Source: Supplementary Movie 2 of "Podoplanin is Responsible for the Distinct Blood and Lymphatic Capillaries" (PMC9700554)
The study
The authors culture human dermal blood endothelial cells (BECs) and lymphatic endothelial cells (LECs), alone or together, and test whether and how the two types recognise each other, including after RNAi against podoplanin (PDPN) or folliculin (FLCN).

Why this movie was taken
It is a same-cell-type condition in a wound healing assay. LECs stained with red or green membrane dye were seeded in the two wells of an ibidi insert (7,000 cells per well) on plastic and left to adhere for 24 h; the insert was then removed, leaving a cell-free gap. The matching figure labels these cells as luciferase-RNAi controls. Colour reports only which well a cell came from: here red is on the left and green on the right. Single panel, a narrow strip. The text gives hourly imaging for 48 h; the file has 41 frames, with no clock or scale bar.

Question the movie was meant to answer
How do two LEC populations move in the gap, and how do they behave if they come into contact?

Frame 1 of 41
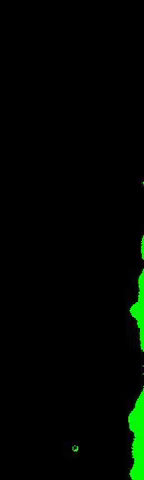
Two sheets of human dermal lymphatic endothelial cells face each other across bare plastic, and they differ only in the well they came from and the membrane dye they carry. Luciferase RNAi is the control treatment, so podoplanin and folliculin should be at normal levels. In endothelial monolayers generally, VE-cadherin junctions hold neighbours together and contact restrains movement. Cells at a free edge lose that restraint on one side, extend Rac- and actin-driven lamellipodia into the open space, and pull followers along through their junctions. The experiment asks how the two fronts advance and what same-type cells do if they meet: stop and form junctions, mix, or pull back.

For now the gap is open and the populations are apart. Only the right-well cells have entered the strip, as a shallow, broken margin along one side, and no left-well cells are visible, so their front probably lies just outside the field. The right-well margin already bulges in places and is missing in others, although the insert wall was straight. That could mean early protrusion by some edge cells or simply uneven seeding; one frame cannot separate these. The signal looks thresholded into solid areas, so individual cells and junctions cannot be distinguished.

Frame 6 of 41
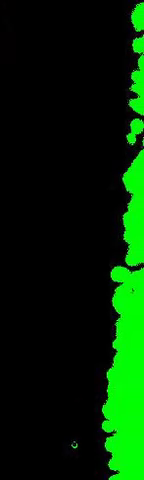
The right-well LECs are now invading the free space as a mostly cohesive sheet. The whole margin moves toward the opposite well, while a stationary speck on the plastic rules out stage drift. The advance is fastest over the first two or three frames, then slows. That fits edge cells quickly spreading lamellipodia once released from contact, followed by slower migration that depends on followers, though neither lamellipodia nor traction is visible here. Division alone is unlikely to move a front this soon.

The part of the front that began ahead stays ahead, so the initial unevenness was probably mostly a starting difference in position or density. The lagging stretch enters as separate, rounded patches, suggesting sparser, weakly joined cells. A cleft also opens midway along the front, perhaps where neighbours lost contact while pulling apart, although thresholding could exaggerate it. No left-well front has appeared, so this movement began without contact between the two populations.

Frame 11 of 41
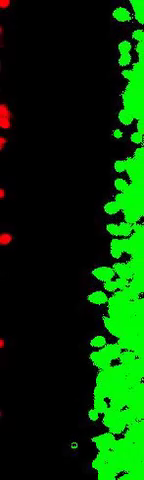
The right-well LECs are loosening from a compact sheet into a front of partly separate migrating cells. Midway along the margin, a rounded bulge tapers toward the open plastic, while a neighbour below it speeds up, draws level with the most advanced cells and separates from the sheet. Pointing forward suggests front-rear polarity, probably with Rac-driven protrusion ahead and weakened junctions behind, neither of which is visible here. The margin overall advances steadily, so the earlier "mostly cohesive" description now fits less well.

Behind the front, small openings appear and many widen. Cells may be spreading and pulling apart as they move into free space, but thinning or fading dye falling below threshold would look similar.

The left-well LECs now enter as scattered patches, which grow inward over the last three frames. Both populations are therefore closing the gap, yet a wide empty zone remains. The right-well cells' loosening thus precedes any visible contact with the other population.

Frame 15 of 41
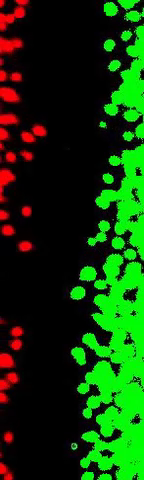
The two lymphatic populations are closing the gap together, and the left-well cells are now the faster side. Their leading pair crosses new plastic at a nearly constant pace each frame and separates into two distinct bodies. The foremost right-well cells slow after the first frame to less than half that rate. At the height of the left-well leaders, the empty zone has roughly halved, but no opposite-well cells have met. Cell-to-cell differences in speed on both sides suggest individual motility within a shared outward drift, probably biased by free space ahead.

The right-well front keeps resolving into single rounded bodies with widening spaces behind it. The tapered leaders became rounder while still advancing, so their points were weak evidence for polarity. I would also soften "separate" cells: membrane dye often accumulates internally around the nucleus, so these spots may be cell bodies whose thin lamellae, and perhaps junctions, still touch unseen. Fading dye could likewise exaggerate the spaces.

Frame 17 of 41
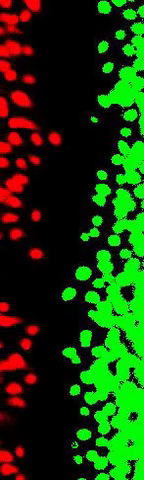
The left-well LECs continue to lead closure, now as a group: followers and newly entering cells fill in behind the front, while most leading right-well cells advance more slowly. The foremost left-well cell pulls clear of its neighbour, mainly in the first step, whereas in a pair just below the rear cell catches up slightly. Spacing is therefore changing cell by cell, which fits individual motility within a shared bias toward free space better than a rigidly coupled sheet.

Many left-well cells also drift along the gap as they cross it. The right-well cells do not share this drift and the speck on the plastic stays put, so it is probably real steering, perhaps from crowding or neighbours, though the cause is not visible.

The tips of the two fronts have drawn level near mid-gap, but at different heights, so no stained bodies touch. Unseen thin lamellae could be closer. Spaces in the right-well sheet keep widening, consistent with spreading or fading dye.

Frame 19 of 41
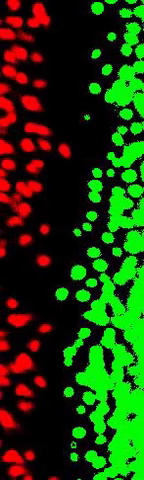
The two lymphatic populations now overlap in depth without meeting. The foremost left-well and right-well cells have passed each other's level by about one body width, but they lie far apart along the gap. No opposite-well bodies touch, so any slowing or recoil on contact remains untested. Left-well leaders still mostly outpace right-well leaders.

Steering along the gap looks partly local. Left-well cells on one side of their sparsest stretch drift strongly toward it, while those just beyond it drift slightly back, as if migrating into the less crowded plastic. Reduced contact inhibition there could cause this, but the drift extends farther than that stretch, so it is not the whole explanation.

Within each population, neighbours both separate and rejoin. One right-well cell breaks from its cluster and moves ahead, two clusters nearby become linked by a narrow strand, and a left-well follower catches its neighbour until their stained bodies merge. These look like changeable same-type contacts, though junctions are not visible. Slits widening behind the right-well front suggest cells arranging into files, or fading dye.

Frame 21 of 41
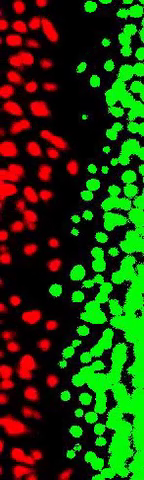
The two lymphatic populations have come within about one body width of each other at several places, but no opposite-well bodies touch. The closest approach is mutual: the foremost left-well cell steers diagonally along the gap, while a right-well cell moves toward it, roughly halving their separation. Further along, another left-well cell advances into the pocket between two right-well leaders.

No consistent braking is seen. The foremost left-well cell loses forward progress mainly by turning, not slowing; another leader slows sharply, but others keep pace or speed up. Thin lamellae, invisible here, could already be touching, so a contact response cannot be excluded.

Individual steering also appears among right-well cells: one elongates and runs diagonally into open plastic while its neighbours barely advance. Same-type groupings stay loose, as a left-well cluster splits into a round and an elongated body and a right-well file breaks into three. This suggests weak or changeable adhesion, though thresholding may exaggerate the right-well breaks.

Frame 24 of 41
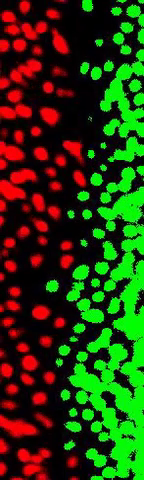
The two lymphatic fronts are now interlocking and mostly losing speed, led by the right-well side. Its foremost cell already lies deeper than the nearest left-well leaders, and its steps shrink almost to a halt. Nearby right-well leaders stall, and one backs away and along the gap while a left-well cell advances, keeping them apart. The left-well cell in the pocket also stops and slips back slightly. Left-well cells facing open plastic keep moving, and one wedge-shaped cell comes within a body width of a right-well cell that is sidestepping along the gap.

The earlier "no consistent braking" therefore no longer holds. Body spacing across the interface is now similar in places to spacing within each population, so unseen lamellae probably already touch, and contact inhibition could be slowing both sides. Yet some right-well cells stall or drift back well short of any left-well body, so contact cannot be the only cause. No stained bodies from opposite wells touch.

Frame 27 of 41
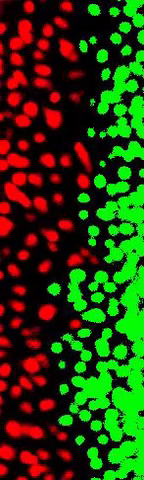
The lymphatic fronts are now adjusting to each other locally rather than stopping along one line. Midway along the interface, two small right-well cells back out of the gap at a steady pace as left-well cells advance behind them, and by the end each joins or nearly joins right-well neighbours. That could be contact repulsion through unseen lamellae, or pull from same-well neighbours.

Elsewhere a left-well cell keeps moving into the notch between two right-well bodies, almost touching both, without visible recoil. Some right-well cells farther along still edge forward, while the foremost one holds its place. The slowing seen earlier was therefore not a general halt, and responses differ cell by cell.

The wedge-shaped left-well cell narrows into a spindle directed largely along the interface, probably reorienting as space ahead closes.

Two stained left-well bodies also lengthen and resolve into smaller pairs, the one midway dimming steadily as it does so. Neither rounds up or brightens first, as a cell entering mitosis usually would, so stretching that divides the internal stain is the likelier reading, though division cannot be excluded.

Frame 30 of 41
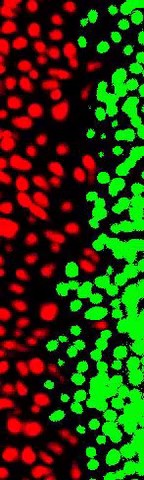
The lymphatic populations are starting to intermingle, with single left-well cells slipping between right-well neighbours. The cell in the notch keeps a nearly steady pace, travels roughly two body widths, and stretches along its path beneath a large right-well body. On the way its stain comes right against that body, the first direct meeting of opposite-well bodies, and it does not slow. Meeting same-type cells therefore does not necessarily stop or repel a cell; probably it squeezes through contacts that give way, though junctions are invisible.

Midway along the interface, a left-well trio also moves inward and turns into a compact, parallel group. Right-well cells just beyond it withdraw and merge with their own sheet, and one stained body ends almost touching the trio. Others farther along keep backing away and join into a chain, so contact repulsion or pull from same-well neighbours remains possible.

Responses still vary: the foremost right-well cell, which had held its place, now edges back and links to a neighbour, while others farther along advance. The large left-well cell opposite it barely moves. Local yielding and infiltration now describe the interface better than general braking.

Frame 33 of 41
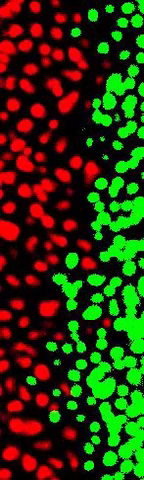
The lymphatic populations now infiltrate each other in both directions, so signs of right-well yielding were only local. One small right-well cell travels about two body widths among left-well neighbours, slowing each frame, while a left-well cell slips behind it and ends against another right-well body. Lower down, a left-well cell closes quickly on a right-well cell and stays against it through the next frame, without obvious recoil. Slight signal overlap there might be blur or thin membranes lying over one another.

Near the top, two neighbouring left-well cells at the border probably divide. One gives way to two bodies that share most of its dye. A frame later the other, which has rounded, brightened and touched a right-well cluster, does the same. Each product holds about half the parent's dye, and within each pair the two move more than two body widths apart, one toward the right-well cells and one back. Rounding followed by an even split fits mitosis better than breakup of the stain, though no chromatin is seen.

Deep in the notch, the infiltrating cell slows and also resolves into a large and a dim body that drift apart; its uneven split is less certain. By contrast, the two stained pairs formed earlier rejoin into single bodies, which fits stretching. Same-type cells probably tolerate prolonged contact while rearranging, though junctions remain unseen.

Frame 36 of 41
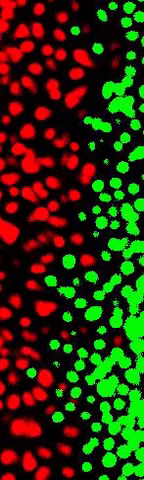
The lymphatic populations keep intermixing, and contacts between them end as well as form. Two opposite-well pairs low in the strip stay against each other for about three frames and then part in the last step. One pair slips apart diagonally. In the other, the left-well body gives way to two dim spots on either side of its former position, so a probable division, rather than repulsion, may have ended that contact. Prolonged contact is therefore tolerated without prompt recoil, but it need not become stable attachment.

Near the top, the sister bodies from the likely divisions keep behaving as separate cells. The inner one of each pair moves further into right-well territory, while the outer ones hang back, and each keeps its own dim stain. That independence weakens the idea of stain breakup.

The interface also still advances by local exchange. Midway along, a small right-well cell leaves its cluster and moves steadily inward, while the left-well cell opposite backs away increasingly fast, elongates and reaches a same-well neighbour. They never visibly touch, so unseen lamellae or pull from neighbours could explain the retreat.

Other infiltrators slow: a left-well cell pushes deeper among right-well cells, then nearly stops, while the right-well infiltrator mainly slides along a large left-well body. Local crowding probably limits both.

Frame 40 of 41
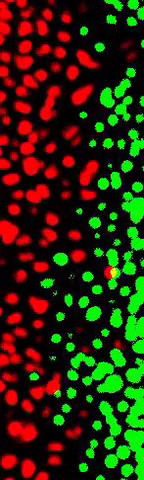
The lymphatic populations have largely settled into an interlocked border, where most cells shift slightly and neither side gains ground overall. Same-type cells in contact still show no uniform repulsion. Low in the strip, a left-well cell edges forward and ends against a small right-well cell. Midway, an opposite-well pair drifts toward the left well at nearly constant spacing, perhaps through shared traction or unseen junctions. The deepest right-well infiltrator barely moves, while another near the top backs out steadily before stopping, without visible contact.

The deepest mixing is by two dim left-well cells near the top, probably one sister from each of the two likely divisions. They travel on together to more than two body widths behind the foremost right-well cell at that level, where stained right-well bodies are sparse. So infiltration continues locally after the border as a whole has stopped.

One round left-well body behaves differently. It appears at the interface and crosses right-well territory by two to three body widths per frame, while the cells it overlaps barely shift. That suggests a loosely attached or detached cell passing over the layer, so its mixed signal is probably overlap rather than fusion or dye transfer. Its overlaps should not count as junctional contact.

Several right-well clusters resolve into single bodies, through continued rearrangement or fading dye.

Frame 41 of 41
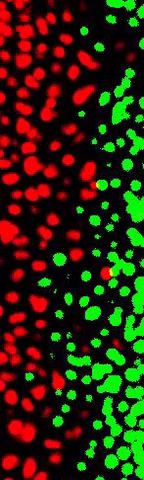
The lymphatic border stays interlocked but active in this last interval. The deepest right-well infiltrator, nearly still before, moves about half a body width among left-well cells, mostly regaining ground it had lost. Near the top, several right-well cells ease back toward their own well while neighbours merge into a larger group, perhaps through same-well traction. The two left-well cells deep in right-well territory stay there, one holding and one slipping back about half a body width. Below them, a left-well cell's stain reaches a right-well body and slightly overlaps it. One frame cannot show whether they will hold or separate. Low in the strip, another opposite-well pair remains in contact.

The fast round left-well body nearly stops beside a right-well cluster. It could be lodged or reattaching, so "detached" remains a guess.

Overall, these control LECs migrated into the gap, slowed unevenly near one another, then partly intermixed, with contacts that were tolerated and sometimes ended, and a few cells probably divided at the border. That fits same-type cells without uniform repulsion, but junctions, podoplanin and folliculin are not visible, and their roles need the knockdown and LEC–BEC comparisons.

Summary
Lymphatic endothelial cells released from a confluent edge migrate into bare plastic, probably because free space relieves contact inhibition and biases protrusion forward. Times assume hourly frames, which the file cannot confirm. At frame 1 (0 h) only right-well cells edged the strip. They advanced quickly, then slowed by frame 6 (about 5 h), and their front loosened into separate stained bodies as left-well cells entered from about frame 9 (about 8 h). Left-well cells then led closure, and the fronts overlapped in depth by frame 19 (about 18 h). Near one another, by frame 24 (about 23 h), many cells slowed, sidestepped or backed away. The first stained bodies from opposite wells met around frames 28–29 (about 27–28 h), as one left-well cell slipped between right-well cells, and several more pairs touched by frame 33 (about 32 h). A few left-well cells at the border probably divided from frame 32 (about 31 h) onward, and some contacts later ended. By frames 40–41 (about 39–40 h) the populations formed an interlocked, still active border. Junctions, lamellae, podoplanin and folliculin were not visible.

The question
The movie answers this partly. Both LEC populations migrate inward, loosely and at unequal speeds (frames 6–19). On approach their responses vary: some cells stall or retreat, while others continue (frames 24–30). Cells then infiltrate in both directions, and opposite-well bodies stay against each other without prompt recoil (frames 29–36), although two pairs part at frame 36, one as its left-well body splits. Net advance then stops on both sides and no continuous cell-free gap remains between them. These control cells therefore tolerate same-type contact without uniform repulsion. Mixing is mostly shallow: the fronts cross along only about a tenth of the border, though two left-well cells go more than two body widths beyond the foremost right-well cell beside them. Because the dye shows mainly cell bodies, first membrane contact and junction formation cannot be timed. Brief recoil could also be missed: in cultured EphB2 cells, same-type contacts lasted on average only 45–72 minutes (PMC5550979). Recognition itself needs the LEC–BEC and knockdown comparisons; in the paper's LEC–BEC movie, the stained fronts have not yet met by the last frame.

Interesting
First, some right-well cells back away from left-well cells without visible contact (frames 24–27), and one left-well cell does the reverse by frame 36. Contact through unseen lamellae, or pull from same-well neighbours, could cause this. The retreat is clear; its cause is a guess. Imaging a membrane reporter with VE-cadherin, plus traction microscopy or cutting the rear contacts, would separate these.

Second, a round left-well body crosses right-well territory at two to three body widths per frame, then nearly stops (frames 38–41). It may be a loosely attached cell riding over the layer and lodging. I am moderately sure it is not crawling within the layer. Confocal z-stacks with a viability dye would test this.

Third, left-well cells probably divide where the fronts meet. Near the top, two neighbouring bodies each split into two carrying about half the dye, one after rounding and brightening (frames 31–33). The products separate at once and then move independently, and the inner one of each pair becomes one of the deepest infiltrators. I am fairly confident these two are divisions; two later splits are less clear, and two earlier ones (frames 25–27) rejoin by frame 32, so they were probably stretched cells. Whether division helps cells cross the border is a guess. A histone reporter with a proliferation block would decide.

